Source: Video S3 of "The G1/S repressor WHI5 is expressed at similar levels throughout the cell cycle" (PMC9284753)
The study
The author images single WHI5 mRNA molecules in live, unsynchronised budding yeast and counts them at different cell cycle stages. WHI5 encodes a repressor of the G1/S transition. The mRNA is tagged with 12 PP7 RNA hairpins, which are bound by a PP7 coat protein fused to two yeGFPs, expressed from a plasmid.

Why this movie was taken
It is one of four matched movies, with and without the hairpin tag and with and without the yeGFP plasmid. Here the cells (Whi5-PP7tag, BY4741 background) carry the hairpin tag but do not express yeGFP. It is a raw scanning Number and Brightness time series: repeated confocal raster scans of one field under 488 nm excitation, in log-phase cells in SC + 2% glucose. One grey-scale panel, with the same intensity scale as the other movies. Field 30 x 30 µm (256 x 256 pixels); pixel dwell 64 µs; frame interval not stated. The optical section is under 0.8 µm deep, so only a slice of each cell is seen.

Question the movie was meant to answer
What signal, if any, do cells with the hairpin tag alone give in the yeGFP channel, and how is it distributed in space and time?

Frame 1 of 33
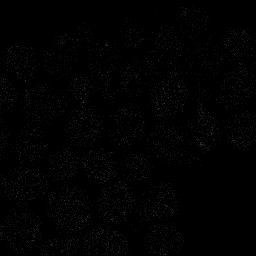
These are log-phase budding yeast that transcribe WHI5 with 12 PP7 hairpins in the message but lack the partner that would make it visible. Whi5 protein normally binds SBF and holds back G1/S genes until G1 cyclin-Cdk activity, and in many models dilution by growth, relieves the block. In the full reporter, coat protein dimers carrying yeGFP would load onto each hairpin, so a single mRNA would stand out as a bright moving particle above unbound coat protein. RNA hairpins do not fluoresce, so this strain shows what the cell itself contributes to the yeGFP channel. Number and Brightness analysis depends on that baseline, because it uses each pixel's mean and fluctuation over repeated scans.

At the start, the cells give only faint, grainy emission, filling rounded patches about 4 µm across, the size of yeast cells, while the cell-free medium is almost black. The signal therefore comes mostly from the cells, probably flavins and flavoproteins excited at 488 nm. A few cells have slightly brighter patches, perhaps flavin-rich mitochondria or just chance photon clustering; one frame cannot separate these. No spot stands out as an mRNA particle would, and neither nuclei nor cell cycle stages can be identified at this level.

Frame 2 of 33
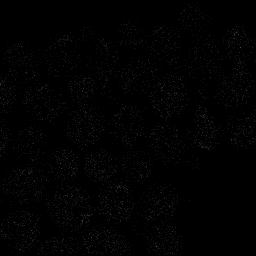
The cells hold the same weak emission over a second scan, as expected of a steady pool of endogenous fluorophores. At 64 µs per pixel a full scan takes at least 4 s, far too short for growth or cell cycle progress in cells that double in roughly 1.5 to 2 h, and the cell-sized patches stay in place beside dark medium.

Within the cells the grain has rearranged almost completely, and most of the brighter clusters from the first scan are gone, with others appearing in different cells. That weakens flavin-rich mitochondria as their cause and favours chance photon arrival, although mitochondria can shift within a few seconds. One cell beside the empty medium keeps a slightly brighter lower edge, so some real structure remains possible there. No particle can be followed between scans, which fits hairpin-tagged WHI5 mRNA staying invisible without coat protein–yeGFP.

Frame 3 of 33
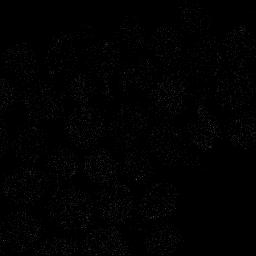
The cells' endogenous emission has begun to slip: averaged over all of them it is about 8% below the first scan, more than the roughly 2% by which the average flickers. Bleaching of flavins under 488 nm light is the likely reason, though three scans cannot yet prove a trend. Some cells look consistently brighter than others. The cell beside the empty medium and a rounded cell further inside the cluster stand out in all three scans, so they may hold more flavin, or the thin optical section may cut them nearer their middle.

In the cell beside the medium, the lower edge stays bright for another scan, perhaps from mitochondria under the cell cortex, while a new cluster along one side could still be chance. Elsewhere the grain has reshuffled again. A compact bright cluster at another cell's edge had at most a weak counterpart in the previous scan, so it cannot be called a particle, and without coat protein–yeGFP it is not expected to be WHI5 mRNA.

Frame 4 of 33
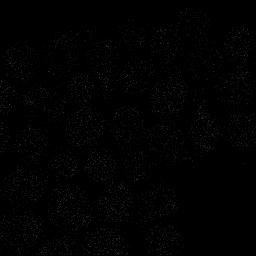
The cells' endogenous emission neither recovers nor falls further in this scan and stays about 7% below where it began. Some mid-cluster cells fill in slightly while cells in the lower part of the cluster lose a little more. A single cell this dim flickers by about a tenth from scan to scan, so such opposite changes are expected even if a slow, shared flavin bleaching runs underneath. The rounded cell inside the cluster and the cell beside the empty medium remain among the brighter ones, which supports a lasting difference in flavin content or in where the optical section cuts them.

In the cell beside the medium, the lower edge is bright for a fourth scan while the cluster along its side has broken up into general grain. The edge is therefore the better candidate for a real structure, possibly cortical mitochondria. The compact cluster at another cell's edge is weaker but still about twice as bright as the rest of its cell, in the same place, so it may be fixed too. Nothing behaves as a trackable particle, consistent with hairpin-tagged mRNA remaining dark on its own.

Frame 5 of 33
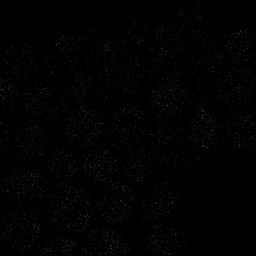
The cells' endogenous emission is now about 10% below the first scan on average. Several cells toward the upper left look dimmer while others hold their level, and that patchiness is what photon flicker would add to a slow loss shared by all the cells, most simply flavin bleaching.

The differences between cells persist. The rounded cell inside the cluster and the cell beside the empty medium are again among the brighter ones, and a third rounded cell lower in the cluster has ranked with them in all five scans. That favours a real difference in flavin content or in where each cell is sectioned. The cell beside the medium keeps its brighter lower edge, which strengthens the case for a fixed structure there, perhaps mitochondria.

A small cluster at the margin of a lower-left cell lies where emission was already raised in the last scan, so it could be another peripheral structure, although noise shaped by video compression is not excluded. No mRNA-like particle can be followed.

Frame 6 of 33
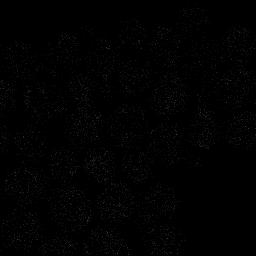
The cells' endogenous emission takes a further step down, to about 85% of its starting level. Nearly all parts of the cluster take part, and the upper-left cells dim further, with only one or two filling back in. A loss shared by neighbours and accumulating over scans points to flavin bleaching under repeated 488 nm excitation, with photon flicker on top. The rounded cell inside the cluster and the one lower down remain among the brighter cells, consistent with lasting differences in flavin content or sectioning.

The cell beside the medium again has a brighter lower edge, and its opposite end has also stayed brighter over several scans. Flavin-rich mitochondria near both ends could do this, but so could two adjoining cells cut by the same thin section. A small cluster in an upper cell has now been present in the same place in every scan, so it is probably a fixed structure. The lower-left cluster is weaker, though its margin remains brighter than the rest of that cell. Nothing moves as a followable particle, so hairpin-tagged WHI5 mRNA still contributes no recognisable signal.

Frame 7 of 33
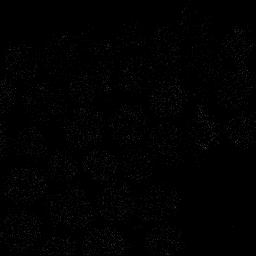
The cells' endogenous emission stays near 87% of its starting level, so the loss of the earlier scans has not been regained. That is what bleaching predicts and what pure flicker would not. The rounded cell inside the cluster is still among the brighter ones, and a cell near the bottom has brightened. The rounded cell lower down has dipped but still outshines its immediate neighbours, so its lasting difference in flavin content or sectioning stands.

The cell beside the empty medium keeps both bright ends, and grain along one side now links them around a dimmer middle. That leans toward one cell with peripheral flavin-rich mitochondria rather than two adjoining cells. The small cluster in the upper cell is present for a seventh scan in nearly the same place, as a fixed structure would be. Without coat protein–yeGFP it is unlikely to be WHI5 mRNA, and still no moving particle can be followed.

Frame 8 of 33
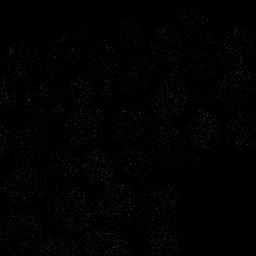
The cells' endogenous emission has drifted down to about 83% of its starting level. Individual cells still change in opposite directions around that shared loss. Two lower-left cells have dimmed and the cell near the bottom that brightened last time has slipped back, while a mid-cluster cell and one toward the upper left fill in more strongly. Photon flicker of about a tenth per cell explains these differences, and flavin bleaching is the likely cause of the common trend.

The cell beside the empty medium remains among the brightest, but its emission now follows a rounded outline and its lower edge barely stands out. That supports one cell rather than two adjoining ones. One weak scan does not undo an edge that was bright in every scan before. The small cluster in the upper cell is fainter yet still well above the rest of its cell. A compact patch at the margin of a cell at the far left was absent from the scan just before, so it gives no evidence of an mRNA particle that could be followed.

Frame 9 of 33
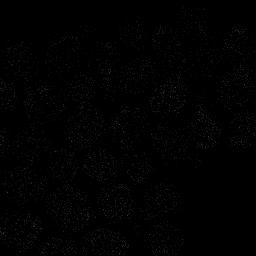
The cells' endogenous emission has fallen to about 81% of its starting level, continuing the slow shared loss expected of flavin bleaching, while single cells flicker either way around it. The mid-cluster cell and the cell toward the upper left that filled in last time have both dimmed, and a lower-left cell and the rounded cell inside the cluster have gained grain.

The cell beside the empty medium is still among the brightest, which supports a lasting difference in flavin content or sectioning. Its lower edge shows modestly again, in the place it has held since the first scan, so a fixed peripheral structure is the better reading. Its neighbour on the side away from the cluster has also had a brighter lower margin in every scan so far, possibly from mitochondria.

The compact patch in the cell at the far left has faded, and a weak cluster in a mid-cluster cell has no clear predecessor. Neither can be followed as a particle, consistent with hairpin-tagged WHI5 mRNA staying dark without coat protein–yeGFP.

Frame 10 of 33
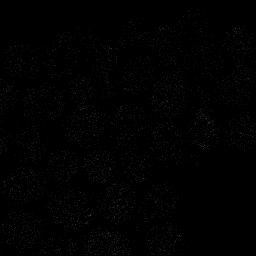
The cells' endogenous emission is down to about 78% of its starting level, a loss now more than ten times the scatter of the average and shared across the cluster. Flavin bleaching is the simplest cause. A general shift of flavins to their reduced, non-fluorescent form could add to it, but nothing here reports redox state. Around that trend neighbours still flicker: the lower-left cell that gained grain has dimmed, the cell just above it and one at the bottom have filled in, and the rounded cell inside the cluster has slipped.

The cell beside the empty medium emits mainly from its two ends and the side linking them, around a middle that has been dimmer in every scan. That pattern fits peripheral flavin-rich mitochondria around a vacuole or nucleus. Its neighbour's lower margin is less distinct than before but has recurred in the same place throughout, so it is probably real as well.

Small patches at the outer edges of two upper cells recur in nearly the same place, as fixed autofluorescent structures would, and neither gives a path to follow as an mRNA particle.

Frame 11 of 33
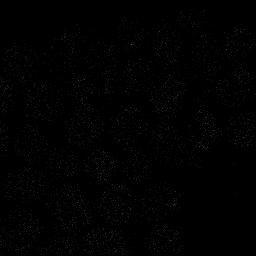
The cells' endogenous emission holds near 80% of its starting level in this scan, without regaining what it lost. The decline is also slower than at first, as when the most easily bleached flavins go early and a more stable pool remains. A lower-left cell has dimmed while several cells at the upper right show more grain, the uneven pattern photon flicker adds.

In the cell beside the empty medium, the lower edge is at its most distinct for several scans, while the middle stays dimmer than the rest of the cell. Peripheral flavin-rich mitochondria around a vacuole or nucleus remain the best guess. The neighbouring cell's lower part has brightened again, in the place where its margin has been bright before.

Of the two small patches at the outer edges of upper cells, one persists weakly in place and the other has largely gone. New compact clusters in another upper cell and at a lower cell's margin stand out in this scan, but with no path leading to them they give no sign of a WHI5 mRNA particle.

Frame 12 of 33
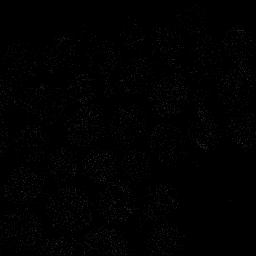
The cells' endogenous emission has slipped to about 76% of its starting level, so the shared loss continues, most simply as flavin bleaching. Neighbours still flicker in opposite directions around it: the lower-left cell that dimmed has filled in again, while one above it on the left has faded.

The cell beside the empty medium keeps both ends, with the lower edge in the same place for a twelfth scan, and its middle is dim as it has been throughout. The recurring edge is the best evidence here for a fixed structure, perhaps peripheral mitochondria, and the lasting dim middle may be a vacuole or nucleus that holds little flavin. Its neighbour's lower margin also persists, though reduced to a small patch.

The two compact clusters that appeared last scan, in an upper cell and at a lower cell's margin, have largely dispersed. Weak patches at the outer edges of two upper cells remain in place. Neither behaves like a moving particle, consistent with hairpin-tagged WHI5 mRNA staying dark without coat protein–yeGFP.

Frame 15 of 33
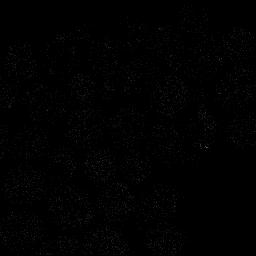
The cells' endogenous emission falls a little further over these three scans, to about 73% of its starting level. The dimming in many mid-cluster and lower cells is part of this broad, accumulating loss, most simply flavin bleaching under repeated scanning. An upper-left cell brightens against the trend, as flicker allows, and the rounded cell inside the cluster dips and partly recovers.

The cell beside the empty medium keeps its upper end and one flank around a dim middle. Its lower edge is weaker for one scan, then returns in place as the most compact bright patch in the field. Tagged mRNPs in glucose-fed yeast have effective diffusion coefficients of about 0.04–0.05 µm² per second (PMC4811765), enough to shift by several tenths of a micrometre or more between scans, so a patch held at one edge for fifteen scans fits an anchored, perhaps mitochondrial, structure better than a free WHI5 message. Its neighbour's lower margin is fainter but still above the rest of that cell.

A patch at the upper edge of a lower mid-cluster cell also recurs, another possible fixed source, and no particle traces a path.

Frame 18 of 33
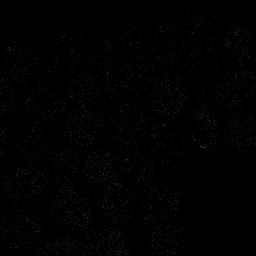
The cells' endogenous emission continues its slow decline, to about 70% of its starting level. The mid-cluster and lower cells that had dimmed do not recover, which supports slow flavin bleaching over flicker. The loss is much gentler than in the first ten scans. The upper-left cell that had brightened slips back.

The cell beside the empty medium keeps its upper end and flank, and its lower patch, less distinct for one scan, is again compact and in place. Its middle is very dim. The persistent periphery fits flavin-rich mitochondria beneath the cortex, and in yeast mitochondria are known to be anchored at the mother cell's far tip and the bud tip (PMC4742906), though nothing here identifies the organelle.

The patch at the upper edge of a lower mid-cluster cell recurs through every scan, brightening and then fading without leaving its place, so it is a stronger candidate for a second fixed autofluorescent source. A small isolated spot near the cluster's centre has no predecessor, so nothing shows a path expected of labelled WHI5 mRNA.

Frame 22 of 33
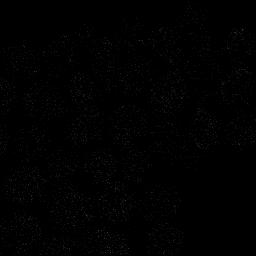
The cells' endogenous emission is down to about 66% of its starting level, a sustained loss that fits flavin bleaching. Individual cells still flicker: the rounded cell inside the cluster keeps its grain through every scan, mostly in its lower half, and a lower-left cell ends fuller.

The cell beside the empty medium holds its outline and flank. Both ends weaken by the last of these scans, when the lower patch looks like diffuse edge grain, yet each is still brighter than the rest of the cell. Its brightest point shifts along the edge between scans. Mitochondria that stay near the cortex but move or leave the thin section could do this, as could sparse photons from one extended structure.

The patch at the upper edge of the lower mid-cluster cell brightens, then weakens near the same place. An upper-right cell repeats a brighter upper margin in all four scans. The isolated central spot left no successor, so no path suggests a labelled WHI5 mRNA.

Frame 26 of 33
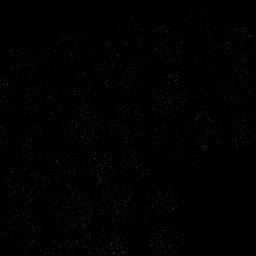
The cells' endogenous emission edges down to about 64% of its starting level. The slowing loss suggests a bleached fraction and a more stable remainder, with photon flicker around both. The lower-left cell that had filled in has thinned and the rounded cell inside the cluster ends slightly weaker, while cells lower in the cluster hold their grain.

The cell beside the empty medium regains a compact patch at its lower edge, close to its earlier place, and keeps its upper end. The patch varies from scan to scan but has never dropped to the level of the rest of the cell. A peripheral source, perhaps mitochondria drifting through the thin section, is therefore well supported as a structure, though not identified.

The upper-right cell's margin stays brighter than the rest of that cell through all four scans, with another cluster appearing lower on its side. A small cluster at the margin of a lower-left cell strengthens and fades where emission has been raised since early in the series, as another peripheral structure might. No path suggests a labelled WHI5 mRNA, consistent with the hairpins being dark alone.

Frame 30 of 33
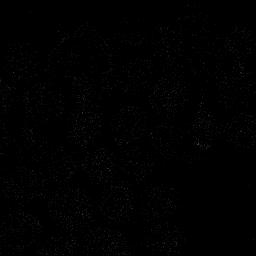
The cells' endogenous emission reaches about 60% of its starting level, with most of that loss already behind it, so repeated 488 nm scanning has probably bleached much of the more labile flavin signal. Cells at the upper right fill in partway through and then thin, while a rounded cell below the cluster's centre keeps its grain and remains one of the brightest. Within that cell the brightest part changes from scan to scan, as chance photon clustering or mitochondria shifting through the thin section could produce.

The cell beside the empty medium remains among the brightest. Its lower edge fades for one scan, then returns and now forms a short arc with its peak on a different part of the edge. An elongated peripheral source, possibly a mitochondrion, fits this better than one fixed point.

The small cluster at the lower-left cell's margin varies in strength near its earlier position, which adds to the evidence of structure there. No particle can be followed between scans, consistent with hairpin-tagged WHI5 mRNA staying dark without coat protein–yeGFP.

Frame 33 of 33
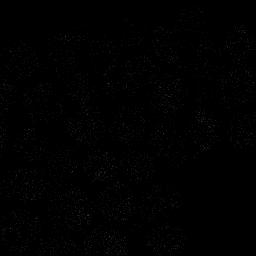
The cells finish with the same faint, cell-filling emission, probably flavins, but at only about 58% of the level they began with. Every cell has dimmed while outlines and positions are unchanged, so bleaching under repeated 488 nm scanning is the simplest cause. A shift of flavins to their reduced, dark form or a small focus change could contribute. The rounded cell inside the cluster stays visible in every scan, and grain in the cell below the cluster's centre gathers toward its lower part.

The cell beside the empty medium shows its lower arc only weakly in these scans, ending as a small patch on that edge, while the upper end brightens. A patch at the outer margin of an upper-left cell recurs in nearly the same place in every scan here. Both fit peripheral autofluorescent structures, perhaps mitochondria, seen through photon flicker, though the organelle remains unidentified. The cluster at the lower-left cell's margin is now only a trace.

No particle can be followed as an mRNA, as expected if tagged WHI5 message is dark without coat protein–yeGFP.

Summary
WHI5 encodes a repressor that binds SBF and restrains G1/S transcription. These cells carry the PP7 hairpin tag in the gene but lack coat protein–yeGFP, so the hairpins have no fluorescent partner. What remains is weak endogenous emission, probably from flavins and flavoproteins. It fills cell-sized patches from frame 1, while the medium stays nearly black. The frame interval is not stated, but 33 scans at 64 µs per pixel take at least about 2.3 minutes, too brief to expect much cell cycle progress.

The main event is a fade. Mean cell emission falls to about 78% of its start by frame 10, 66% by frame 22 and 58% by frame 33, and every cell takes part (to roughly 50–75%). It is fast at first and then slows, while cells stay in place, so bleaching under 488 nm light is the simplest cause. Around this trend the fine grain reshuffles at every scan, as photon noise would. Averaged over scans, steady structure appears: lasting differences between cells, bright peripheral patches and dimmer interiors. No particle can be followed.

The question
Cells with the hairpin tag alone give a faint, mostly diffuse signal confined to cells, with modest differences between cells and fixed peripheral patches. Over time it declines by about 40%, with single cells flickering by about a tenth around the trend (all frames; frames 1, 10, 22 and 33 are representative).

The matched movies help with the cause. Untagged cells without yeGFP (Video S1) show the same diffuse emission, peripheral patches and fade (about 31%), so none of these needs the hairpins. They are about half as bright here, but one field each cannot show whether strain, focus or compression of such weak signals is responsible. In cells of the labelled strain (Video S4) dim enough to show spots, the brightest compact spot in a scan is typically about eight times stronger than the brightest spot here on the same intensity scale. Spots here recur near their place in successive scans no more often than when scan order is shuffled. Spots that bright would be obvious; much weaker ones could be missed. Because Number and Brightness analysis reads mean and variance over scans, the fade would inflate variance unless it is detrended.

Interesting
First, the cell beside the medium has a bright lower edge in all 33 scans, a bright opposite end in nearly all, and a middle at about half its average level throughout. Mitochondria anchored at the cell's poles, as known at the mother and bud tips in yeast (PMC4742906), could explain the ends, with a vacuole or nucleus in the middle. Confidence is high that the pattern is real and low for the organelles. A far-red mitochondrial marker and a vacuole dye would test it.

Second, similar edge patches persist in many other cells, for example at the outer margin of an upper-left cell, and resemble those in the untagged control. They could be mistaken for slow or anchored mRNA in dim reporter cells, though they are much weaker than labelled particles. Confidence is high that they are fixed and low for their identity. Measuring their spectrum against yeGFP would test it.

Third, averaging the scans shows at least two pairs of rounded cells joined by a narrow emitting bridge, one pair in the upper middle and one at the upper right. They are probably large-budded mothers with buds, past G1/S, and the bridge emission could be mitochondria in the neck. Confidence is moderate for budding and low for mitochondria. A septin marker and a mitochondrial marker would test it.

Fourth, the cells keep nearly the same order of brightness from scan to scan, so the differences are real. They may reflect flavin content, redox state or only where each cell is sectioned. Z-stacks and flavin lifetime imaging would separate these.

